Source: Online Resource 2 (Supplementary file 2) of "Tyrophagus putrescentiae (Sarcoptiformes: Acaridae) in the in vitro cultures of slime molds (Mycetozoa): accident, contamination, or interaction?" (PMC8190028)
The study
The authors grow slime molds in covered dishes on moist filter paper, fed with oat flour or flakes, at 19–21 °C in the dark. Mites, probably brought in with the unsterilized oats, appeared in old cultures. The authors identify the mite and record its behavior on different slime mold species and life-cycle stages.

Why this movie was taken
It is one of a set of films of mites in these cultures. The opening title card reads "Tyrophagus putrescentiae on dead plasmodium of Fuligo septica". The plasmodium is the slime mold's main vegetative form. The film is a single close-up color view, made with a Nikon D7000 camera on an operating microscope and edited afterwards. No stain or fluorescent marker is described. Frame interval, elapsed time and scale are not given; mature mites are at most about 0.5–0.75 mm long. The labels do not identify the separate dark and orange-brown areas.

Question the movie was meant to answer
How are the mites distributed on the dead plasmodium, and what do they do there?

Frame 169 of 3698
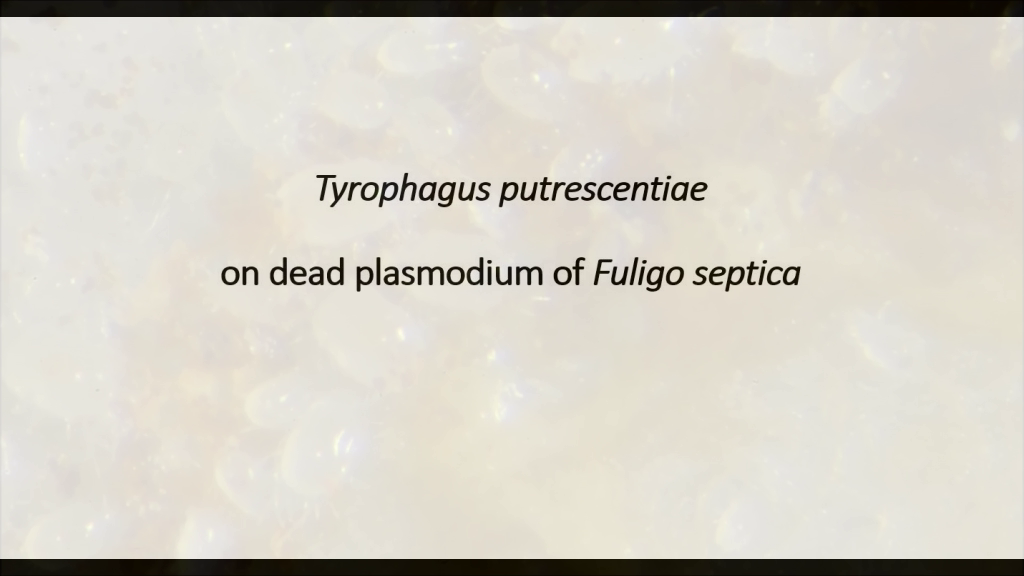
This system is a community of scavengers on a dead giant cell. The living *Fuligo septica* plasmodium is one multinucleate cell that streams its cytoplasm back and forth, creeps forward and engulfs microbes and food particles. Once dead, it can no longer stream, move away or renew its slime coat, so it becomes a protein-rich residue that bacteria and fungi can colonize. *Tyrophagus putrescentiae* is a soft-bodied astigmatid mite that elsewhere eats moulds and foods rich in fat and protein, cutting and scraping with pincer-like chelicerae. It has no tracheae and exchanges gas and water through its thin cuticle, so the moist, covered dish should suit it well.

The film asks where the mites settle on this residue and whether they feed, wander or rest there. The mites are already established: behind the title, many pale, glossy oval bodies lie on the substrate, several close together around the orange-brown material, with fewer visible on the smoother area beyond it. This unevenness could reflect food, moisture or mutual attraction, and the veil of the title card may hide some animals. The orange-brown material is possibly plasmodial remains, but the frame does not identify it. One still cannot show feeding or movement.

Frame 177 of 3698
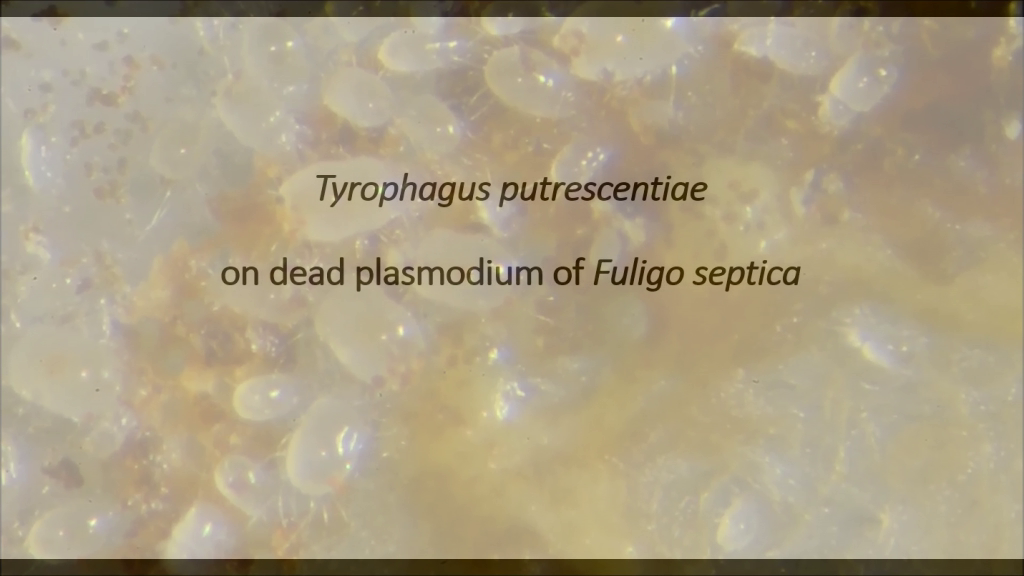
The mites hold their places over these few frames; the change is the title veil thinning, which now shows the colony's structure more clearly. The bodies differ about twofold in length, so the group probably mixes immature stages with adults, as expected if the mites are breeding here rather than just passing through. Long setae fan from many rear ends; in acarid mites these are touch sensors, useful where animals lie almost flank to flank. One mite beside the dark residue shows the groove between its narrow front, which bears the mouthparts, and its swollen hind body, with its front directed toward the residue, though no feeding can be seen.

The uneven spread now looks firmer: mites pack the granular, broken material, while only a few lie on the smoother film. Grazing and droppings could have made that material granular, or it may have decayed first and then drawn the mites; this interval cannot separate the two.

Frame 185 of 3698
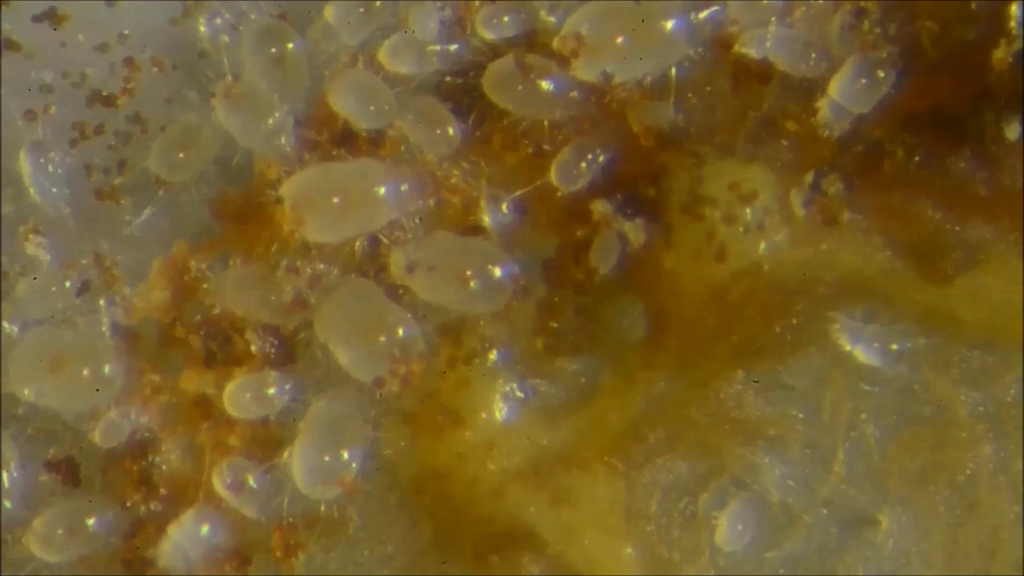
The colony stays in place, with the mites showing at most slight shifts of posture. Such stillness would suit feeding or resting, but mouthparts are hidden and neither can be confirmed. With the title gone, their pale, translucent bodies are easier to read: the cuticle is thin and unpigmented, and a few mites, including a large one at the edge of the group, show a faint orange-brown patch within the body outline. This could be food in the gut, which would link the mites to the residue, though residue seen through or stuck to the body could look the same.

Small, discrete brown granules dot the pale ground beside the group and lie among the mites. They may be faecal pellets, which acarid mites shed as compact, membrane-wrapped packets, or crumbs of decayed plasmodium.

The distribution note needs refining: mites crowd the broken orange-brown material, but few lie on the continuous amber sheet or the darkest residue. Residue alone therefore does not predict where they gather; its texture, moisture or microbial growth probably matters too.

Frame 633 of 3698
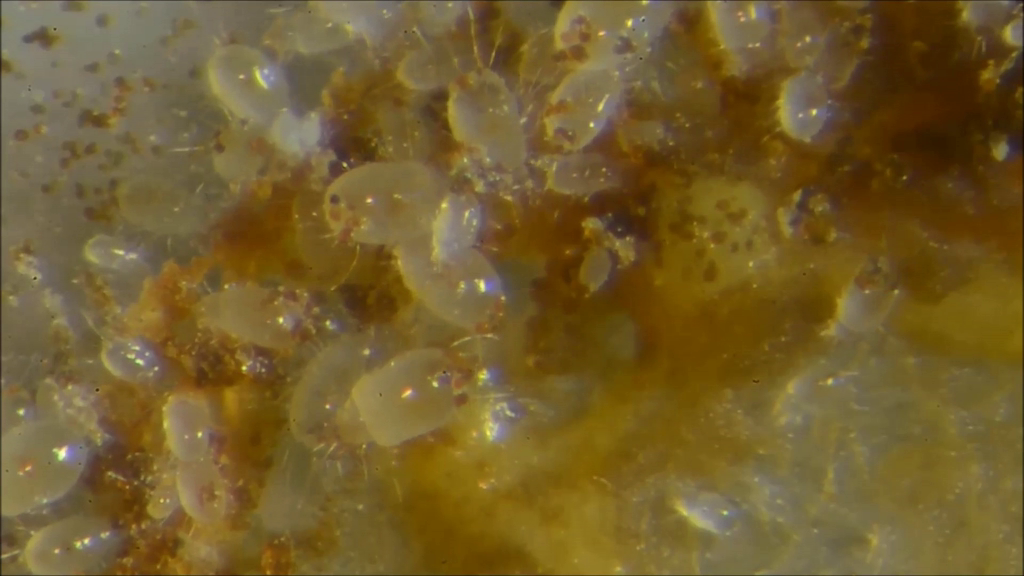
The mites now prove active: they shuffle, pivot and climb over one another while staying on the broken residue, so the stillness noted earlier reflected only a short interval. Small mites travel most. One enters the group, reaches the front of a large central mite and ends up lying across it and its neighbour. The big mites, perhaps adults, mostly hold one spot, then turn; another large mite swings round toward the edge of the amber sheet. Staying in place and then turning would suit grazing on decayed protein or microbes, but no bite is visible.

Crowding without obvious avoidance suggests that contact is tolerated, and in acarid mites pheromones as well as food can hold groups together. Brown granules ride on the ends of several large mites as they turn, which favours adhering crumbs or pellets over gut contents for those spots. Such mites could carry spores or microbes around the dish. The smoother film remains sparsely occupied, though mites do cross it.

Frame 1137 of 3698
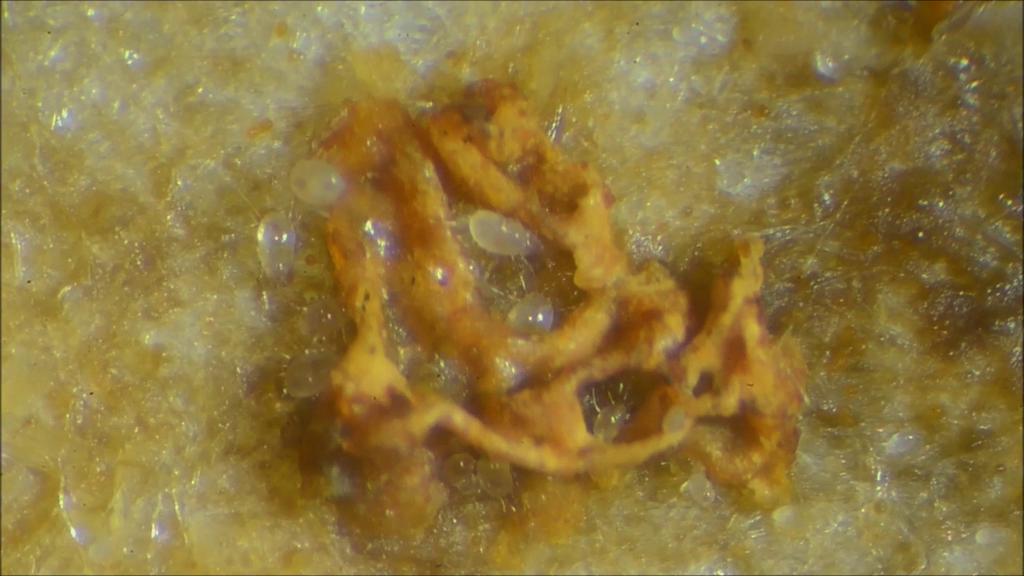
The mites use the dead plasmodium as shelter as well as ground to walk on. The film has moved to other parts of the culture, so the lower numbers here do not mean that mites left. On the way, mites lined the margin of the dark residue and spread onto the adjoining film, which softens the earlier claim that they avoid smooth material.

Here the remains form raised, branching strands, probably collapsed plasmodial veins whose gelled walls and slime outlasted the flowing cytoplasm. Mites in the gaps stay: one pivots and shifts slightly, a neighbour keeps its front tucked against a strand with its rear setae outward, and a third turns repeatedly within a small opening. Mites on the surrounding ground come and go more. The gaps may hold humid air, which would slow water loss through thin cuticle, or offer strand surfaces to graze; no feeding is visible. Two rounded, translucent bodies lie beneath the lowest strand and barely move. Setae fan from one, and each is more than half as long as the largest mite here, so they are probably resting mites, perhaps immatures in the still phase before a moult.

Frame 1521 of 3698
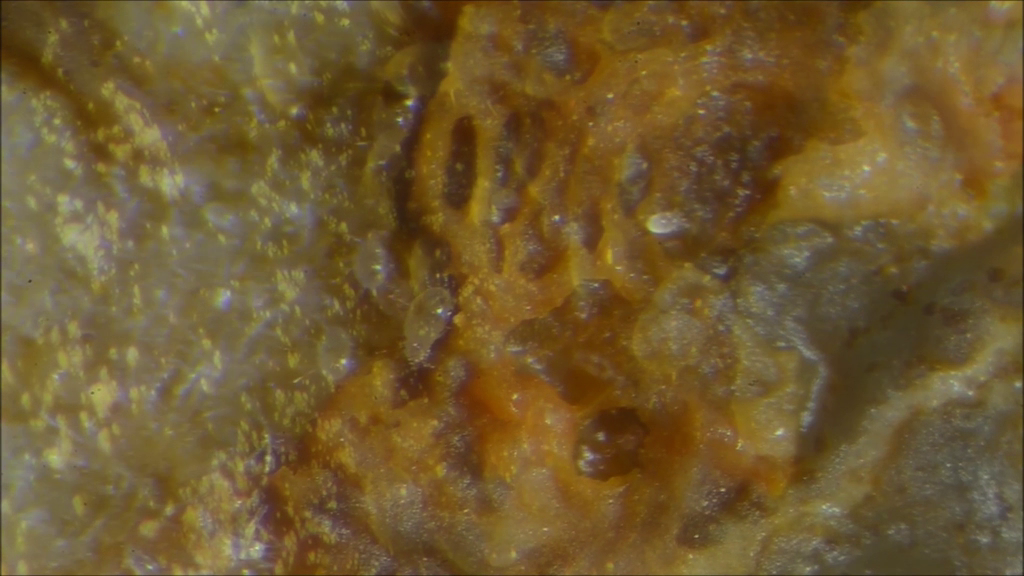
Mites use the edge of the dead plasmodium as both path and resting place. At this new site the residue forms a lattice with elongated openings, probably what remains of a fan of anastomosing veins, and the visible mites gather where it meets the pale ground. A large mite stays wedged in the notch beside the lattice, shifting only slightly, with a smaller one nearby. Another comes down along the lattice edge, slows and almost stops. A round, dark brown mass sits inside the rear of its translucent body and travels with it, probably a food bolus or a pellet forming in the hindgut. That would mean it has eaten dark material, though no bite is visible and a crumb stuck to its back is possible. Following an edge by touch would keep mites near food and humid crevices.

The lattice openings and dark, wrinkled residue hold few recognizable mites, but some may be out of sight: a pale rounded body creeps round the floor of one deep pit, vanishes and reappears, almost certainly a mite. A small white oval with a bristly end never moves; it is about half the length of the notch mite, too large for an egg, and could be a resting immature, a dead mite or a shed skin. The final softening and apparent filling of the lattice is a dissolve into another view, not decay.

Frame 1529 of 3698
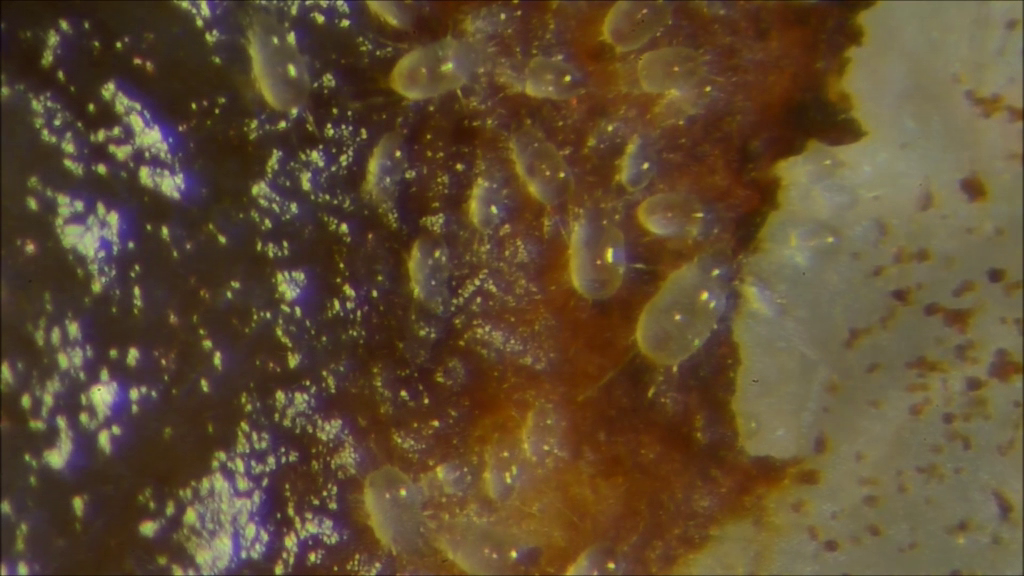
The mites here occupy a band of decaying plasmodium, between dark, wet-looking residue and bare pale ground. The film has dissolved to this view, so the roughly fifteen animals did not arrive during the interval, and no movement can be judged across it. Large and small bodies lie mixed on the orange-brown material, most with some space between them and a few clustered, which again suggests several life stages sharing one resource.

Few mites stand on the glossy dark area. It may be too wet, since surface fluid can trap small mites, or it may offer less food; moderately moist, partly decayed material is probably the better grazing ground.

The residue ends in a sharp, notched edge, and one large mite sits there with its narrower end toward the margin. Grazing could have cut such an edge, but drying and cracking could too. Brown granules litter the pale ground; they could be droppings or crumbs that mites carried outward, or leftover plasmodial fragments. Few mites can be recognized there, but translucent animals hardly stand out against it, and a few faint, glinting forms just over the margin may be mites.

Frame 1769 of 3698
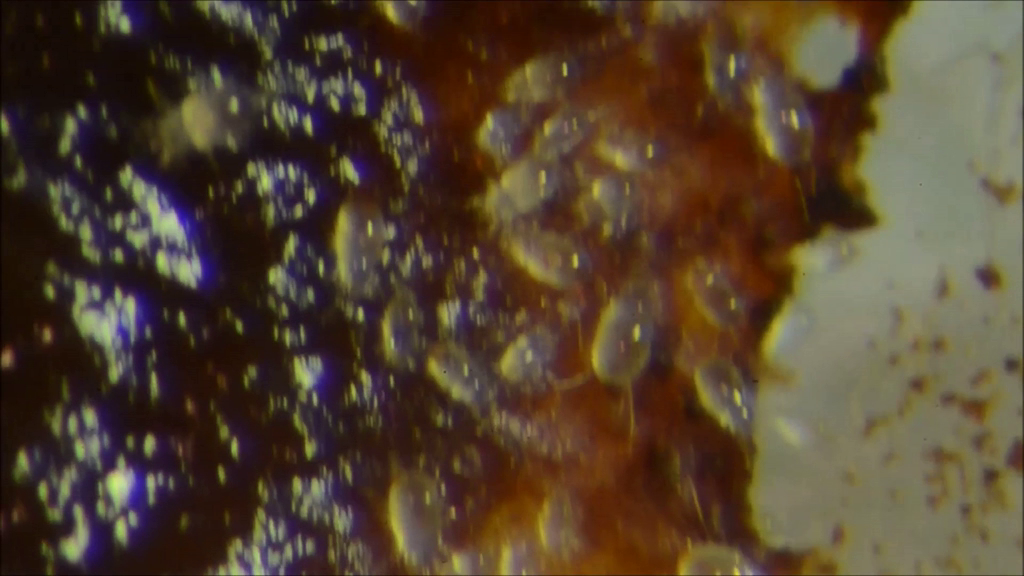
The mites split between staying put and roaming, and the roamers cross both borders of the orange-brown band. One large mite walks out onto the dark, glossy residue, turns, and comes back toward the band, while another takes a similar route behind it. Neither becomes stuck, so my suggestion that this area traps mites looks wrong; more likely they cross it because it offers less to keep them there.

At the outer margin, a translucent mite that was almost invisible on the pale ground climbs front first over the notched edge, turns and stops on the residue. The bare ground is therefore used too, and its mites are easily overlooked. The large mite at the margin swings to face the pale ground, then turns and walks along the edge with its long rear setae trailing. It does not stop long enough to suggest that it is cutting the edge; steering by touch or chemical cues would fit.

Within the band, another large mite barely shifts, as grazing or resting would allow. Nearby a small mite works its way in against a larger pair, so a bunch grows by at least one arrival; food, pheromones or mating interest could hold it. The final view is shifted and blurred, so the rest of the larger cluster may simply have come into view.

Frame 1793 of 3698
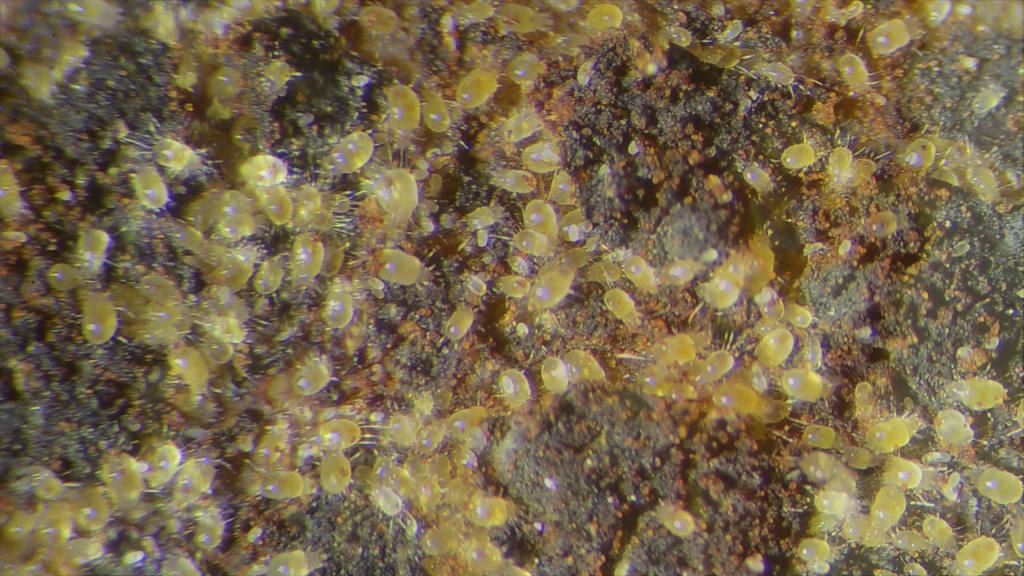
The mites are densely crowded again here, where the dead plasmodium is a loose, crumbly bed rather than a sheet or lattice. The film dissolves to this site, so the hundred or so animals did not gather during the interval. The view is also wider, with mites appearing about two and a half times smaller than at the first site; relative to body size, the crowding is similar to the crowd there, but it extends over far more ground. At the previous site, the bunched mites kept their arrangement as the whole view shifted, so that cluster held together, at least briefly.

Large, medium and very small bodies lie side by side, some overlapping, and small whitish ovals are scattered among them. Those ovals are probably eggs or young stages, and a few paler bodies may be shed skins; together they suggest a colony breeding on the residue. In related acarid mites, rich food and humidity allow rapid population growth.

The mites form dense patches and chains around nearly empty dark, granular areas. These may be grazed-out ground covered in droppings and crumbs, with animals concentrated where food remains, but mutual attraction or decay before the mites arrived could give the same pattern.

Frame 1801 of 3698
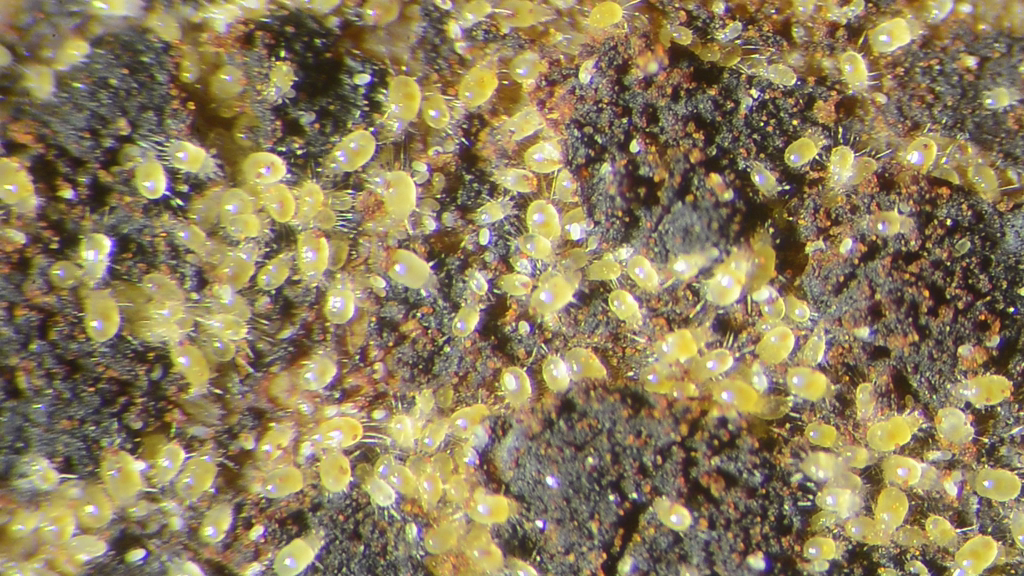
The mites mostly hold their places in the crumbly bed, with only slight turns or shifts, such as one mite in the upper left cluster edging sideways. The dissolve into this view has finished, so the sharper look of the colony is not a biological change. This brief quiet fits grazing or resting, but mouthparts remain hidden.

Several large mites show diffuse orange patches beneath smooth, glossy cuticle. These look more like food in the gut than the granules riding on bodies earlier, and would suit animals eating the orange-brown residue, though stored or waste material is possible too.

The small whitish ovals stay fixed while some neighbours shift, favouring eggs or resting young; one on the dark ground is clear with a distinct rim, perhaps an emptied eggshell. Other mites sit partly beneath a crust edge, so the bed has depth and visible animals probably undercount the colony.

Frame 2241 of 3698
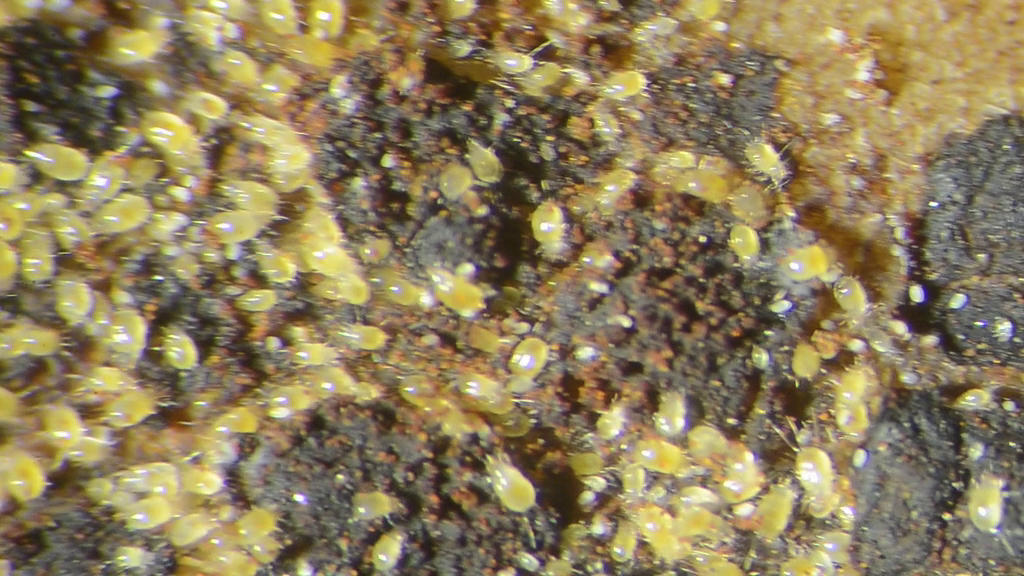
The colony keeps its pattern while its members move through it. Mites shuffle, turn and change neighbours, yet the dense chains between the dark granular patches persist until the view shifts sideways, so the quiet noted earlier was just a brief sample. Several mites appear at different points on the nearly empty patches, which are therefore passable ground. Mites probably slow or stay longer where food, moisture, pheromones or contact hold them and walk on elsewhere, which would keep the chains filled despite turnover.

Some bodies along the ridge beside one dark patch barely move, including translucent ones that could be resting young or shed skins. Nearby small white ovals stay nearly fixed amid the traffic, strengthening the case for eggs.

The shifted view brings in the bed's border: few mites stand on the continuous amber or smooth dark residue, but white ovals lie on the dark surface and along its margin. If these are eggs, laying extends beyond the densest crowd. Feeding remains unseen.

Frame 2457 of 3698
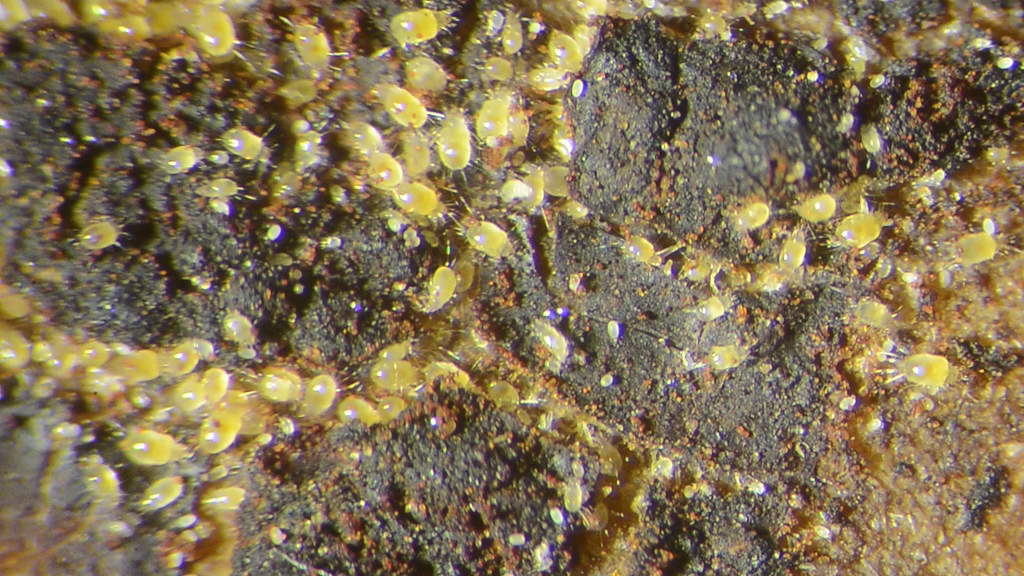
The mites use the dark plates of dead plasmodium mainly as crossing ground and gather in the orange-brown seams between them. While the view is nearly steady, several walk over one raised dark plate, and it is almost empty soon afterwards, with mites along its lower seam. The plate is therefore accessible but holds them poorly. The seams may be old vein tracks or cracks, and probably offer more moisture, microbes or edges to follow by touch. The view then slides on, so the changed numbers at the end do not mean that the central crowd dispersed.

Within that crowd, a large mite with an orange inner patch stays in place, then swings round and seems to edge onto the granular ground. Beside it, a round, pale body never changes position, which suits an immature in the still phase before a moult, or a dead animal. White ovals also stay fixed to the dark plates, again fitting eggs laid away from the crowd. Feeding remains unseen.

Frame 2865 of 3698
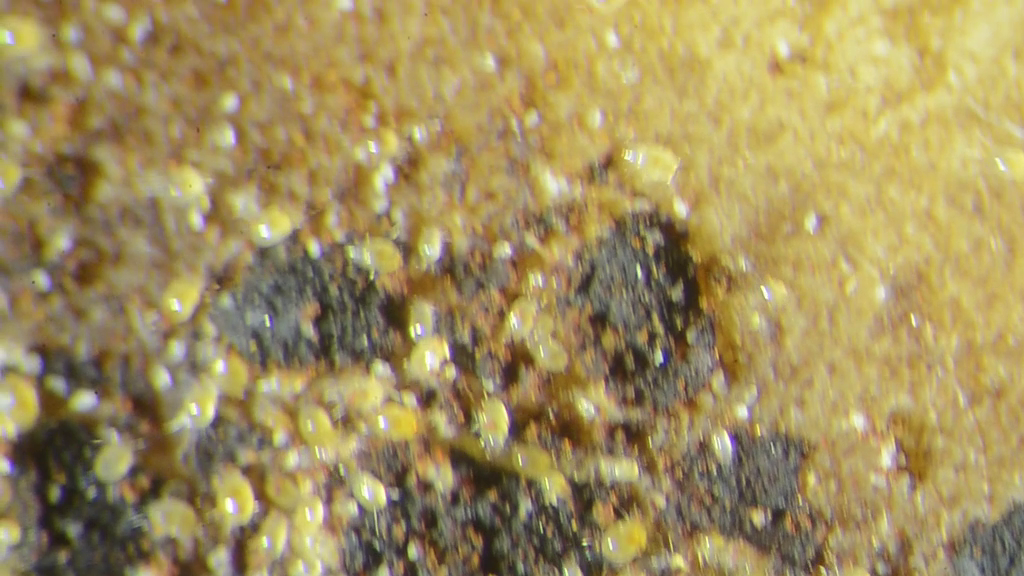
The colony has a ragged frontier, dense within the cracked residue and thinning to scattered animals on the continuous amber sheet. The view pans along this border, so the changing numbers show place, not migration; the last frame is blurred, too soft to judge posture.

Mites do cross the frontier. A large one, apparently the same animal, wanders around a dark speck on the sheet without settling. Later, while the view is steady, another walks about one and a half body lengths across the open surface, passing a white oval that stays fixed, and does not stop to settle. Intact residue is therefore reachable but probably offers few cracks, microbes or neighbours to make mites stop. Cracking may open it to grazing, or grazing may extend the cracks; the film cannot separate these.

On one dark plate at the border, two white ovals keep their spacing while a large mite beside them leaves, further support for eggs. In the seam below, whitish, translucent bodies stay clumped among small ovals, perhaps shed skins, resting immatures and eggs. Seams may thus serve as sheltered moulting and laying sites.

